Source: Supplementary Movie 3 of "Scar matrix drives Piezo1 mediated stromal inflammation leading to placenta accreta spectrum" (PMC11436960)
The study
The authors ask how a uterine scar affects the interaction between maternal endometrial stromal fibroblasts and fetal trophoblasts. Patient-derived fibroblasts are decidualized (dESFs) for 4 days on collagen-coated hydrogels: soft and flat (Physio, like normal endometrium) or stiff and nanowrinkled with more collagen (Scar).

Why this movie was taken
It is a side-by-side invasion assay. dESFs from Physio (left panel) or Scar (right panel) were detached and replated as a monolayer next to a monolayer of HTR8 cells, a human extravillous trophoblast line, on a nanopatterned surface whose pattern runs at right angles to the interface. Red is H2B-mCherry in HTR8 nuclei; dESFs are unlabelled, so their side looks dark. The yellow line appears to be the traced outline of the HTR8 area. Labels mark the HTR8 and dESF sides. The printed clock runs from 0 to 24 h; 13 frames suggest about 2 h per frame. The scale bar length is not stated.

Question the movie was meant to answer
Does the matrix on which the dESFs were decidualized affect how HTR8 cells move into the dESF layer, and if so how?

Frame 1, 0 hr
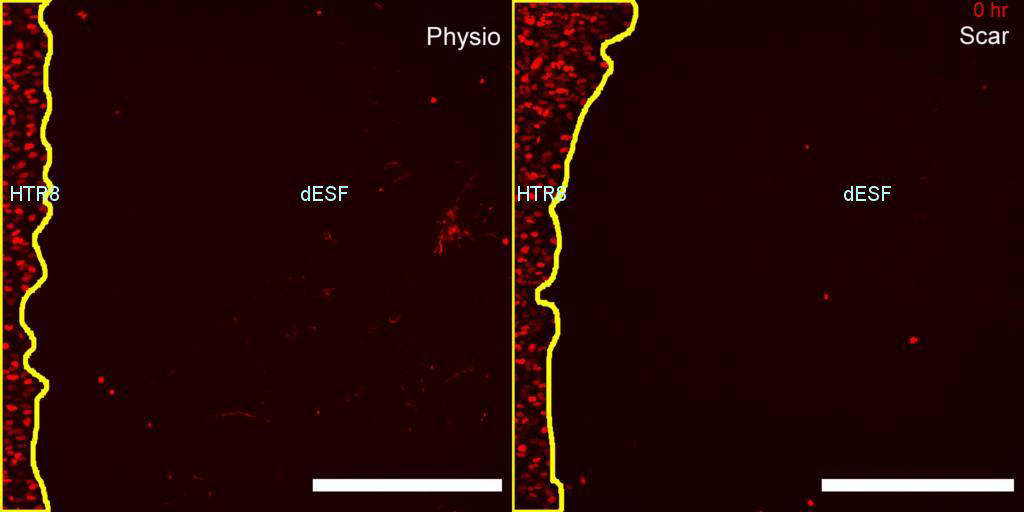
Two cell populations meet here as they would at the maternal-fetal boundary: HTR8 trophoblasts, followed by H2B-mCherry in their chromatin, and unlabelled decidualized stromal fibroblasts. In the uterus, extravillous trophoblasts migrate and secrete proteases to enter the decidua, while decidual fibroblasts can resist or admit them through contractility, adhesion, matrix and secreted factors. Both dESF groups now sit on the same patterned surface, so any difference in invasion would reflect a state the fibroblasts carry over from their soft or scar-like matrix. The ridges run across the interface and probably guide cells of both types along the invasion axis.

At 0 h the populations are still separate. HTR8 nuclei are densely packed behind a continuous front, and the dESF territory holds only scattered bright spots, which may be stray HTR8 cells or debris; the faint fibrous signal in the Physio layer is not nuclear and is probably background. The Physio front undulates gently, whereas the Scar front already bulges far forward at one end, where nuclei are crowded. That probably reflects uneven plating, so invasion must be judged as advance from each starting line. Because dESFs are dark, their intactness, and whether they yield or push back, can only be inferred from HTR8 movement.

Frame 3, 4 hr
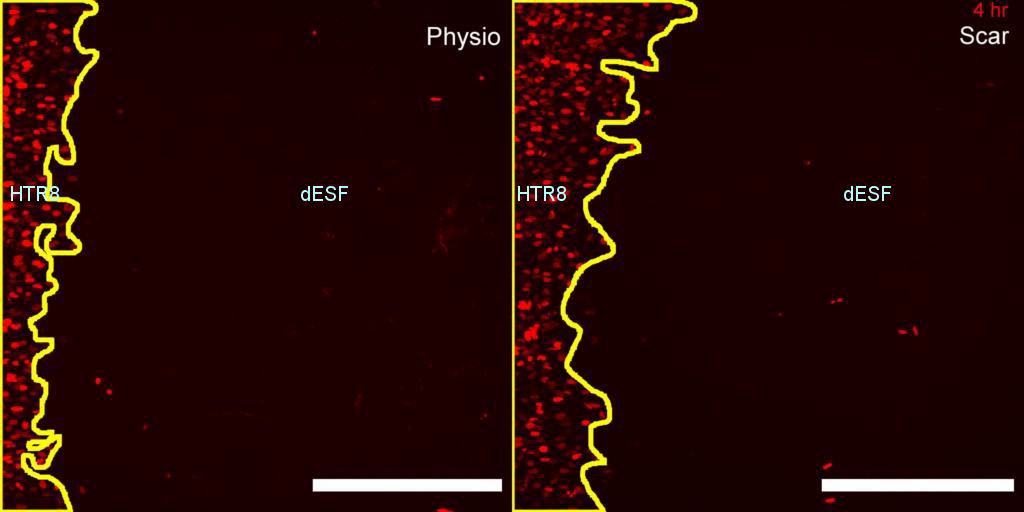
HTR8 trophoblasts are now moving into fibroblast territory on both sides, farther against Scar-primed dESFs. Measured from its own starting line, the Scar front advances roughly twice as far on average, and it does so along nearly its whole length, not only at the crowded bulge. The Physio front moves mainly in its upper half, while lower stretches barely shift. Scar dESFs therefore probably resist less, or stimulate migration more, though uneven starting density and four hours of data leave this tentative.

Both fronts stay largely cohesive but roughen into lobes and clefts, by 2 h in Physio and more clearly by 4 h in Scar. This suggests collective invasion, with leaders using ridge guidance and locally yielding fibroblasts. Nuclei behind the Scar front spread apart, so migration from a crowded sheet, more than proliferation, probably supplies the early advance.

Within the Scar dESF layer, three isolated H2B spots have each become two by 4 h. Division of stray HTR8 cells probably explains some of this, though neighbours entering focus or arriving could too: one pair was already present at 2 h and lies closer together at 4 h. Either way, at least some strays are live cells, not debris.

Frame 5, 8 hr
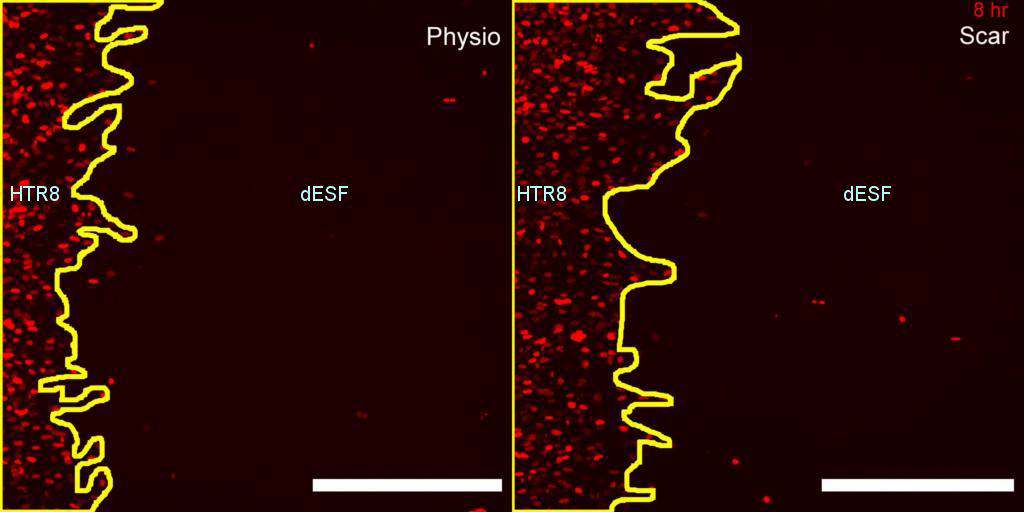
HTR8 trophoblasts keep entering both fibroblast layers, and Physio picks up speed. Over these four hours the Physio front advances about 70% as far as the Scar front, compared with about half before, and its lower stretches, barely moving earlier, now join in. Physio-primed dESFs may therefore delay invasion more than block it, although the Scar front still gains more and its lead in depth grows.

In both layers, invasion now runs through narrow fingers along the ridge axis, probably small groups following guidance cues where fibroblasts yield. One concave stretch of the Scar front lags its neighbours, suggesting local variation in resistance. Several Physio nuclei lie just beyond the traced edge, so some cells may be detaching, or the outline misses them; one lower Physio finger reaches a stray pair already there, so part of that apparent advance is merging.

Stray trophoblasts in the Scar layer are clearly motile, and not only away from the sheet. Two low in the layer travel toward the advancing front, covering between a third and half a scale bar, so the ridges probably set an axis without a direction. Farther in, two nuclei that were close together at 4 h now lie well apart, mainly along the ridges.

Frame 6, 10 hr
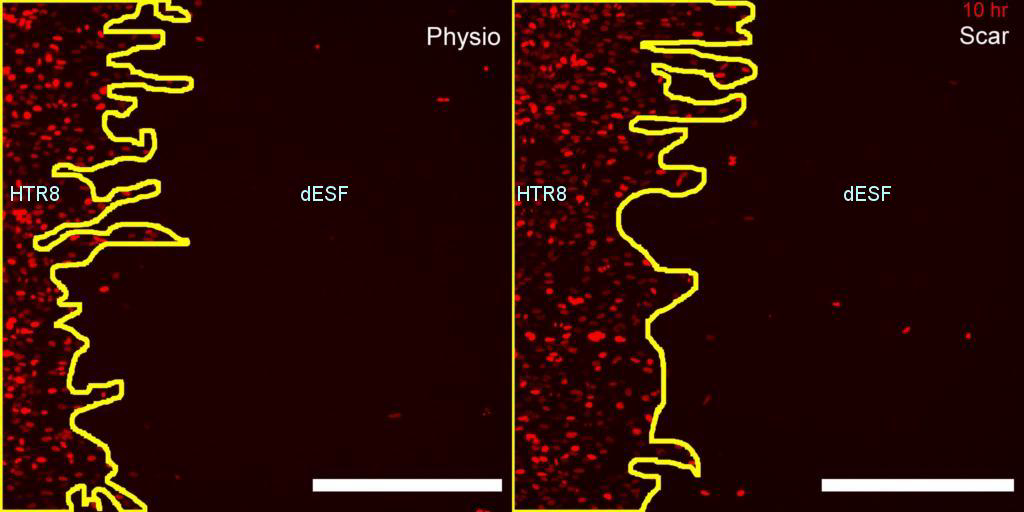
HTR8 trophoblasts invade further on both sides, but in different styles. Along the lower Scar front, cells fill the gaps between earlier fingers, so much of that stretch moves forward as a broad edge. The Physio front splits into longer, narrower fingers separated by deep clefts, mostly in its upper half. Physio dESFs probably still hold ground between narrow strips of entry, while Scar dESFs yield over wider areas, though the unlabelled fibroblasts cannot be seen doing either.

The Physio surge is smaller than its outline suggests. Several new fingers enclose nuclei that were already ahead of the tracing at 8 h and have moved little or modestly; the longest lower finger extends past its last visible nucleus. The apparent catch-up therefore partly reflects tracing.

Isolated nuclei ahead of the Scar front have two origins. In the upper half, a bright nucleus now lies beyond the edge where none like it lay at 8 h, and a fainter one ahead of the concave stretch moves deeper, so single cells probably precede the sheet. Near the lower end, the two ahead are strays still drifting toward the sheet, so they are not leaders that came out of it. The concave Scar stretch still lags, consistent with local resistance or fewer cells behind it.

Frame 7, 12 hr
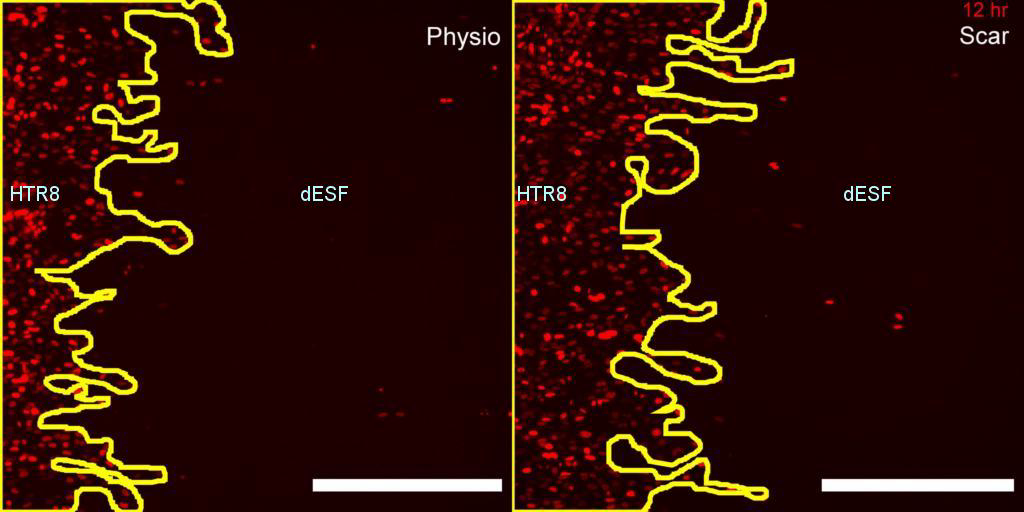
HTR8 trophoblasts now press forward through selected tips on both sides, more than as whole fronts. The leading upper Scar finger reaches deeper into the fibroblast layer, and the lower edge, broad at 10 h, has become fingered too, so a broad edge is not a lasting feature of Scar entry. The lowest Scar finger also lengthens sharply, but over positions near where two inbound strays lay at 10 h; part of its gain is the sheet and the strays meeting. The concave Scar stretch still lags.

In Physio, the top finger lengthens, while two upper fingers seem to withdraw. Nuclei remain in or ahead of those paths, outside the new outline, so this is better explained by tracing, or by leaders separating from followers, than by fibroblasts pushing trophoblasts back.

Isolated nuclei ahead of the upper Scar front lie farther along the ridge axis than similar ones at 10 h. If they are the same cells, contact guidance probably lets them outrun the sheet. Deeper in that layer, a stray spot is now a close pair lying across the ridges while a neighbour is missing: division or the neighbour's return could explain it.

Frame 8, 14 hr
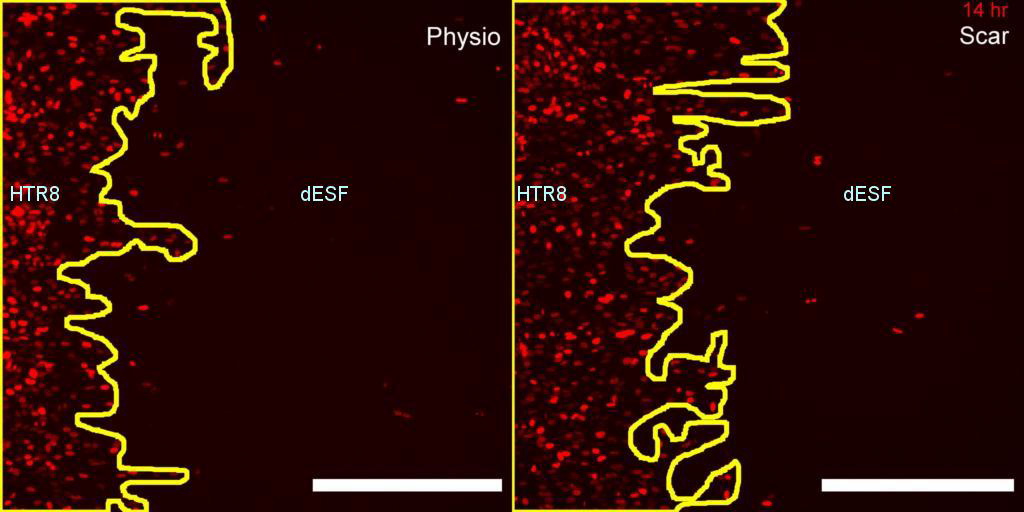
HTR8 trophoblasts now advance less by pushing out new tips than by filling in behind existing ones. In the upper Scar layer, the leading finger holds its depth while its neighbours catch up and the space between most of them closes, leaving one deep cleft. Lower Physio does the same on a smaller scale, as clefts between fingers become shallower. Followers probably use paths opened by leaders, or spread sideways as fibroblasts between them yield. The Scar front remains deeper overall and gains far more than Physio in this interval, but its concave stretch still barely moves, although two nuclei now lie beyond its outline.

Physio's upper outline recedes again and the lowest Scar finger shortens, yet nuclei persist ahead of both, so I would not read this as fibroblasts pushing back. Physio also has isolated nuclei well beyond its front, so outrunning the sheet is not unique to Scar.

Deep in the Scar layer, the 12 h pair separates mainly along the ridges. That fits guided migration, but not division in particular: daughters and a returning neighbour would part in the same way, and no third nucleus is seen beside them.

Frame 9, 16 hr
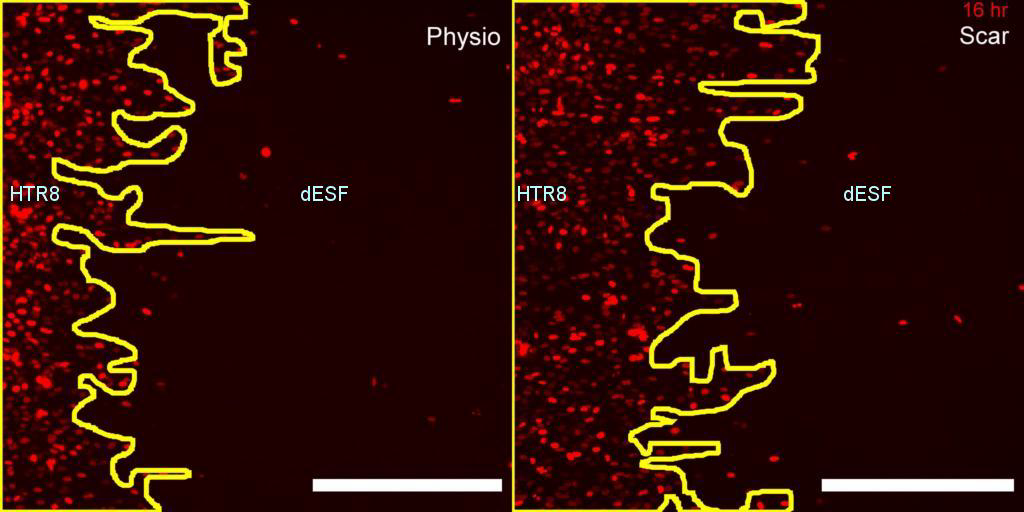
HTR8 trophoblasts move forward on both sides, and the Scar layer still admits them deeper along most of its front. In upper Scar, followers turn the ragged stretch beneath the leading fingers into a broad advancing edge, while one cleft persists. The lagging concave stretch, which had only crept forward, now moves about twice as far as in the previous interval: the two nuclei ahead of it advance together along the ridges, and the front behind them gains a similar distance where it was most indented. The stretch was slow, not blocked. In other work, factors from HTR8 lower dESF contractility and resistance [PMC9485834], so fibroblasts there may loosen gradually, but nothing here reports their tension.

In Physio, the fingers that seemed to withdraw reappear, largely over positions where nuclei persisted at 14 h, favouring the tracing explanation. The long central finger reaches a position where an isolated nucleus lay ahead, so part of its surge is probably reconnection with a leader. Deep clefts remain between these paths, consistent with patchy resistance.

Deep in Scar, the two nuclei of the 14 h pair lie farther apart along the ridges, mainly because one moves away, so contact guidance persists without the sheet.

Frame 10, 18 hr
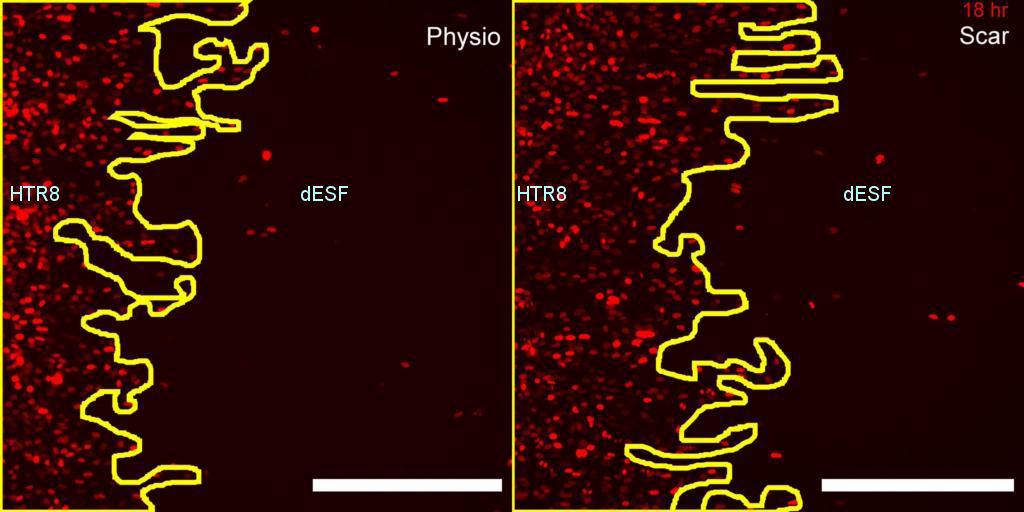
HTR8 leaders in Physio now appear to outrun their followers. The long central finger shortens and widens, but two nuclei sit side by side along the ridge axis beyond its new tip. They probably detached from the finger, or one leader divided, so this is poor evidence of pushback. Near the top, one isolated nucleus lies about a quarter of a scale bar farther from the sheet than its likely position at 16 h, so single trophoblasts can travel fast through Physio dESFs too. Below the central finger, the traced area reaches a nucleus that was already isolated at 16 h, so that gain is partly joining. In upper Physio, trophoblasts fill one deep cleft and advance around it, perhaps along paths where fibroblasts already yielded.

In Scar, the upper tips extend modestly and the broad edge splits into fingers again, so the front alternates between leading and filling. Below them the outline recedes in one place, but nuclei remain ahead. The Scar front stays deeper overall, but Physio advances at least as fast this interval.

Deep in Scar, the two separated strays are closer together again, if these are the same cells: the one nearer the sheet has moved deeper and the other slightly back. Ridges therefore probably set their axis without fixing direction.

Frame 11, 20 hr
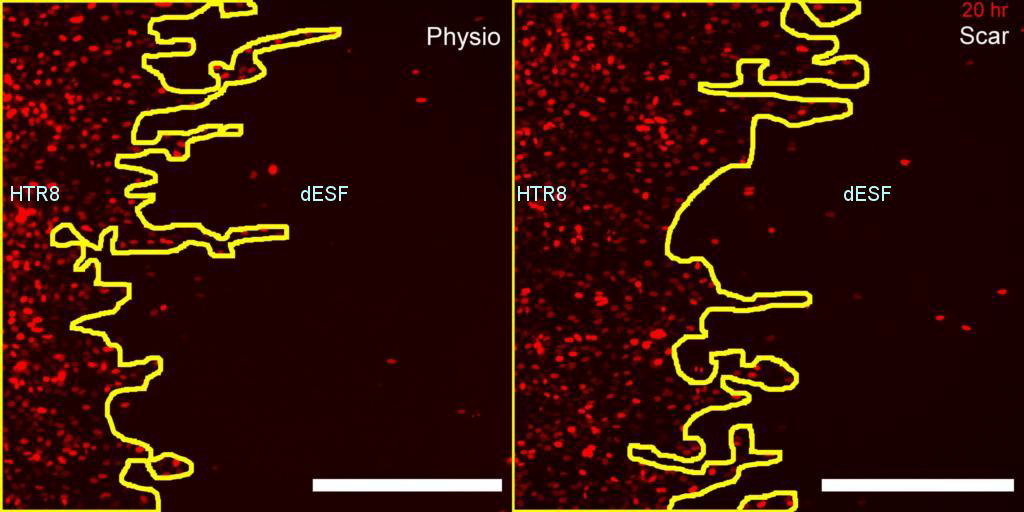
Trophoblast fronts now catch up with their own leaders. In Physio, the long central finger surges out again, but its new length covers nuclei that already lay beyond it at 18 h. Those leaders spread further apart along the ridges while advancing only a little. The connection is therefore mostly regained or retraced, and the earlier withdrawal was not pushback. A top Physio finger likewise reaches an area already occupied by isolated nuclei, whereas the outline below the central finger recedes and leaves its nuclei behind in fibroblast territory. These changes nearly cancel, so Physio's average depth barely rises.

In Scar, the front keeps a modest average advance: the upper tips extend and followers fill the shallower clefts, though the deepest cleft persists. The central and lower fingers lengthen mainly to positions where isolated nuclei already lay, so scouts followed by joining probably operates in both layers. The Scar front remains deeper overall.

Deep in Scar, one bright nucleus moves farther from the sheet, and the two strays that had drawn together separate again, now slightly off the ridge axis, suggesting that guidance biases movement without strictly confining it.

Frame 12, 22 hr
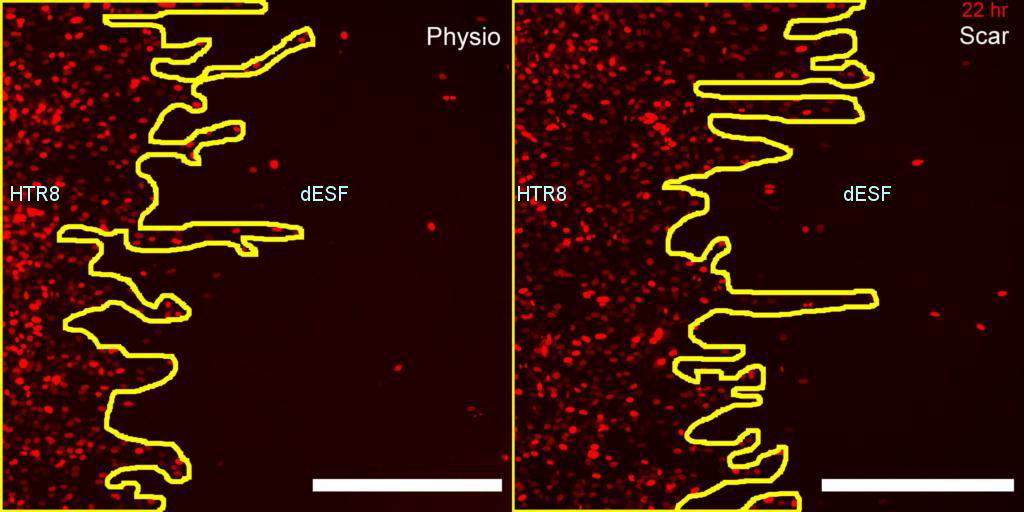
HTR8 trophoblasts in Scar now extend mainly by linking up with a scout. The central finger lengthens sharply, but a faint nucleus already lay ahead of it at 20 h and advances only modestly into the new tip. Behind it, several mostly faint nuclei and one bright close pair lie nearly in single file along the ridges, so the strand is probably a thin chain of cells, not a bulk surge. The oval finger below appears to shorten, yet nuclei remain at or beyond its former tip, arguing against pushback. Along the once-lagging stretch, a pair now lies ahead of the sheet, its nearer nucleus deeper along the ridges than at 20 h, and the front reaches one waiting nucleus. The uppermost tips barely gain.

In Physio, the long upper finger retracts from a nucleus left just beyond it, probably a separating leader, while the central finger extends slightly and the outline below recaptures nuclei omitted at 20 h.

Deep in Scar, the two strays move apart in opposite directions along the ridges, again suggesting guidance of axis without direction. Scar remains deeper overall.

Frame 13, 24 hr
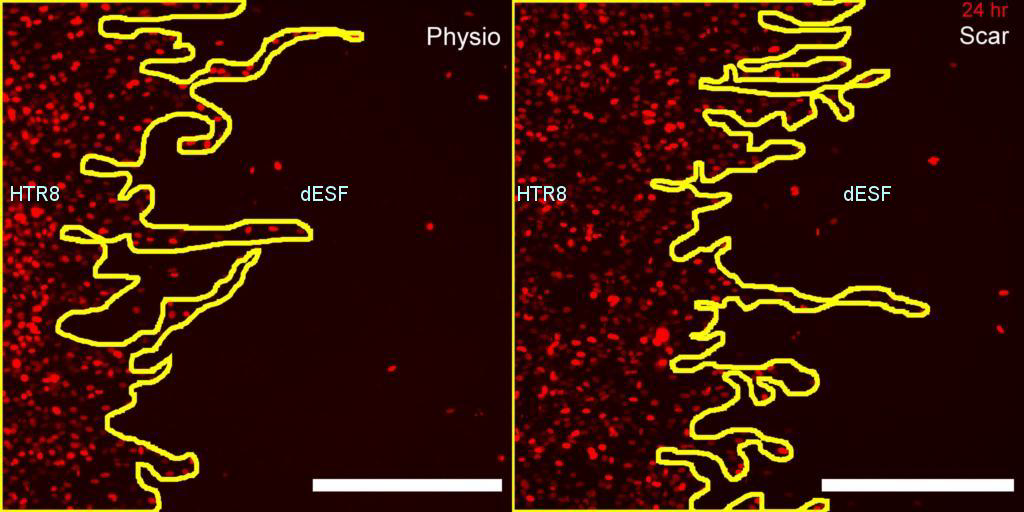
HTR8 trophoblasts end the day still reaching the fibroblast interior partly by linking with cells already there, while both fronts gain little on average. In Scar, the central finger's surge reaches a stray nucleus that lay isolated deeper in the layer at 22 h and now lies slightly closer to the sheet, while the stray beyond it moves away. The nucleus midway along that strand does not advance, so the gain is mostly joining, and the pinched outline suggests weak continuity. The lower oval finger also lengthens, but over an area where nuclei already lay ahead of it at 22 h, so this too is joining or retracing.

Small groups beyond the once-lagging Scar stretch move deeper along the ridges; one nucleus now forms a narrow bar across them, possibly a metaphase plate.

In Physio, the upper finger regains its separated leader. The slanting finger below the center encloses nuclei already present at its base, while its thin outer part shows no clear nucleus and may be tracing.

Scar remains deeper along most of its length at 24 h, except around the once-lagging stretch. That supports a fibroblast state carried over from the scar-like matrix, but uneven plating limits certainty, and the movie cannot distinguish weaker resistance from stronger trophoblast stimulation.

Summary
HTR8 trophoblasts enter a decidual fibroblast layer on shared ridges. The fibroblasts may admit or resist them through contractility, adhesion, matrix or secreted factors, but they are unlabelled, so their behaviour is inferred. At 0 h both trophoblast sheets are compact, with one end of the Scar sheet already farther forward. By 4 h both fronts roughen and Scar has advanced about twice as far from its own starting line; from 4 to 8 h Physio speeds up to about 70% of Scar's advance. From 10 to 24 h, invasion proceeds through fingers along the ridges, isolated scouts ahead of them and followers filling clefts. HTR8 form similar forks in other stromal layers on such ridges [PMC12373941]. Several apparent retractions left nuclei in place, so they reflect tracing or detached leaders more than pushback. One concave Scar stretch creeps until 14 h, then speeds up, but stays the shallowest. Stray trophoblasts also move mainly along the ridges, some toward the sheet and some away. Both fronts slow late. At 24 h Scar's front is deeper along most of its length, while Physio retains long strands separated by deep clefts.

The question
The movie answers this partly. HTR8 cells advance farther into Scar-primed dESFs: about half again as far on average by 24 h, roughly one scale bar against 0.7. Frames 0 and 24 hr show this best, with 10, 14 and 20 hr showing that the lead persists. In the lower half, where both sheets start at similar depth, more than twice as many nuclei lie well beyond the starting line in Scar, so neither the initial bulge nor the tracing explains everything. Because both groups share one surface during the assay, a fibroblast state carried over from the earlier matrix is the likely cause. In related work on the same kind of assay, lower dESF contractility goes with deeper HTR8 entry [PMC9485834]; nothing here reports contractility. This is one pair of fields, Physio is deeper in one central stretch, and the movie cannot separate weaker resistance from stronger stimulation, or stiffness from topography or collagen.

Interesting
First, the longest strand has advanced only about a fifth farther in Scar by 24 h, while the bulk front has advanced half again as far. Scar priming might mainly ease followers' entry. Confidence is low to moderate, since some strands join pre-existing cells. Labelling dESF membranes and tracking leaders and followers separately would test this.

Second, nuclei waiting ahead are repeatedly incorporated into fingers in both layers. Scouts may open paths or attract followers. I am fairly sure joining occurs, but not that scouts cause it; some Scar nuclei that were joined were strays that had come toward the sheet. Laser-ablating scouts and measuring the advance behind them would test cause.

Third, single trophoblasts do not look faster in Scar. From 14 to 24 h a bright scout in upper Scar moves about 0.6 scale bar away from the sheet, but a scout in upper Physio probably covers about 0.9, while other nuclei in Physio barely move. The Scar advantage may therefore lie in how the sheet enters, not in how fast a lone cell travels. Confidence is low, with few cells, two-hour gaps and uncertain identity. Seeding sparse HTR8 cells on each dESF layer, or giving them dESF-conditioned medium, would separate contact from secreted effects.

